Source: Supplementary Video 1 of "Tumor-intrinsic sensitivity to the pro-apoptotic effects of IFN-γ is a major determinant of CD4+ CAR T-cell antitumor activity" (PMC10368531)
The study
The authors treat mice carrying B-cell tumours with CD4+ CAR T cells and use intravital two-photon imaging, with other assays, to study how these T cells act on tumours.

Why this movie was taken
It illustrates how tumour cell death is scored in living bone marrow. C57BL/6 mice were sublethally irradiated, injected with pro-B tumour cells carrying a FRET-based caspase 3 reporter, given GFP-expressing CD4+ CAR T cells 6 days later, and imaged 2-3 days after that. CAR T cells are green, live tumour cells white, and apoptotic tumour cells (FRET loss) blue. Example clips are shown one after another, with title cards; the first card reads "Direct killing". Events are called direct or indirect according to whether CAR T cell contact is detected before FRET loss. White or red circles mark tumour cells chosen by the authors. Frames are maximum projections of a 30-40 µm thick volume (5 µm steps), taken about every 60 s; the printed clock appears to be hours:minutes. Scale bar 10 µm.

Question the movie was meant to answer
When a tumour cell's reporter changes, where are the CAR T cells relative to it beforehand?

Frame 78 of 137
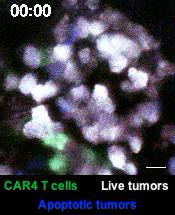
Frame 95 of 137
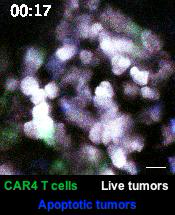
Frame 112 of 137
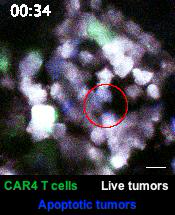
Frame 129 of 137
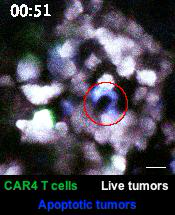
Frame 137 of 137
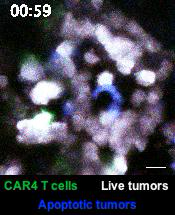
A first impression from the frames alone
An unlabelled dark body meets the 'untouched' target, and the cell arches around it before FRET loss. A dark hole lies beside the target at about 00:16-00:17 and beneath it by 00:20. At 00:24-00:27 the still FRET-positive target already seems to send a limb around it. FRET loss starts only at 00:29-00:30, and the arch becomes a sharp near-ring by 00:51-00:59. The curved shape therefore seems to begin before caspase 3 activation and is not simply a result of dying. If the hole is an unlabelled host cell (macrophage, NK cell or other lymphocyte), this 'indirect' death had a cell contact, just not a GFP-positive one. Killing or engulfment by a host cell could then be the contact-independent arm from the CAR T cell's point of view. Alternatives are a vessel, a fat or matrix gap, or a GFP-low CAR T cell. That the hole at 00:16 and the later one are the same object is inference.

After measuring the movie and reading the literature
Dark gap beside a dying tumour cell
In one tumour cell a dark gap opens about 12-15 minutes before death begins, but the striking ring forms only afterwards and nothing shows that the gap is a host cell; the clip also turns out to come from the movie made with T cells lacking interferon-gamma.

What cannot be tested comes first: no label identifies what lies in the dark gap, there are no z-slices, and the cause of this one death is open.

The circled tumour cell begins as a slanting strand between a bright cell and a cluster below. From about 00:14 a dark area opens beside it and grows to about 8 um. The reporter ratio rises only at 00:29-00:30, while other cells stay at 1.12. The first reader is right that a gap precedes caspase activation, by 12-15 minutes in one event of one.

The step from gap to arch fails. The right-hand limb of 00:24-00:27 is the last of the old strand. It fades to near background by 00:31, and a new arm, blue when first seen, appears from about 00:45. At FRET-loss onset the gap is joined to an older dark space. It does not move by itself, is partly refilled by target-coloured signal, and has no green excess.

Gap opening is common: in the same clip only 1 of 15 other gaps at a strict threshold, and 2 of 23 at a looser one, were followed by a local ratio rise. Against my reading, the target's gap is the largest at both thresholds. None of 13 indirect events in Videos 2, 4 and 5 repeats the sequence, by eye; one Fig. 3a still resembles it.

An extra check changed the context. Clip 2 matches a corner of Supplementary Video 3 almost perfectly (correlation 0.996-1.0), and Video 3 is titled IFN-g-/- CAR4 in WT host. This is that movie's single counted indirect event. If the title is right, T-cell interferon-gamma did not trigger it, so the paper's main route to indirect death cannot explain this cell. That leaves background apoptosis, which Fig. 2e shows at a low level in untreated mice, a hidden or earlier CAR T contact, or host cells. The paper's Prf1-/- host experiment used WT CAR T cells and does not test phagocytes, so it bears on this event only weakly.

Myeloid cells acting remotely and macrophages ingesting live tumour cells are known in melanoma. Here a host-cell contact is possible but not shown. My description, about 70%: the cell withdrew or shifted in depth, a gap opened, and after death began it spread or broke up round that gap. Host-cell labels and z-slices would decide.

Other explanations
1. Unlabelled host cell (macrophage, NK, other) contacts and kills the target: about 15%. For: gap precedes FRET loss, is large, unlabelled cells are invisible, and CAR T IFN-g is absent here. Against: gap open to nearby space at onset, no independent movement, partly refilled by target signal, 0 of 13 look-alikes. The source's Prf1-/- host data argue against perforin-dependent host killing in general, but used WT CAR T cells and do not test phagocytes or this event.
2. Fixed vessel, fat cell or matrix space: about 10%. For: stationary late. Against: the spot was full of tumour signal for 13 min, though overlying cells could mask it in projection.
3. GFP-low CAR T cell: about 3%. No green excess.
4. Arch made of two or more dying cells or fragments: about 35%, compatible with the best explanation. Blue signal grows from top and bottom and meets at about fr 123-126.
5. Drift, bleaching, display scaling: rejected for the ratio change (reference cells 1.12). The red circle adds a little red to some windows.

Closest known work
Nearest: PMC10368531 (source, opened): same event class, same event shown twice, host effectors considered; does not describe the gap, arch or unlabelled contact. 
PMC10307640 (opened, passages): CD4 T cells and IFN-activated iNOS+ monocytes/macrophages kill melanoma cells remotely. Same: indirect CD4-driven death via host myeloid cells. Differs: melanoma, TCR T cells, no marrow caspase reporter.
PMC13193709 (opened, passages): labelled CD169+ macrophages seen ingesting live melanoma cells. Same: host cell takes live tumour cells. Differs: skin, no CAR T cells, no FRET reporter.
PMC7681101 (search result only): caspase-3 FRET imaging of CTL killing in liver.
Left as new: one description of a gap opening 12-15 min before FRET loss, and the note that Video 1's indirect example is the IFN-g-/- event.

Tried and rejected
Closed body at onset (not shown), independent movement (no), dim GFP (no), bleaching or drift (no), persistence of the early limb into the arch (no). Automatic circle detection missed most events; crops were placed by hand. Control gap (89,84) overlaps the target window and was dropped. An enclosure score did not single out the target; the later gap-opening test did rank it largest. Clip 1 did not match Video 2, 3, 4 or 5 (correlation up to 0.54). My first version leaned on WT IFN-g results to explain this death; a check removes that argument for this event.

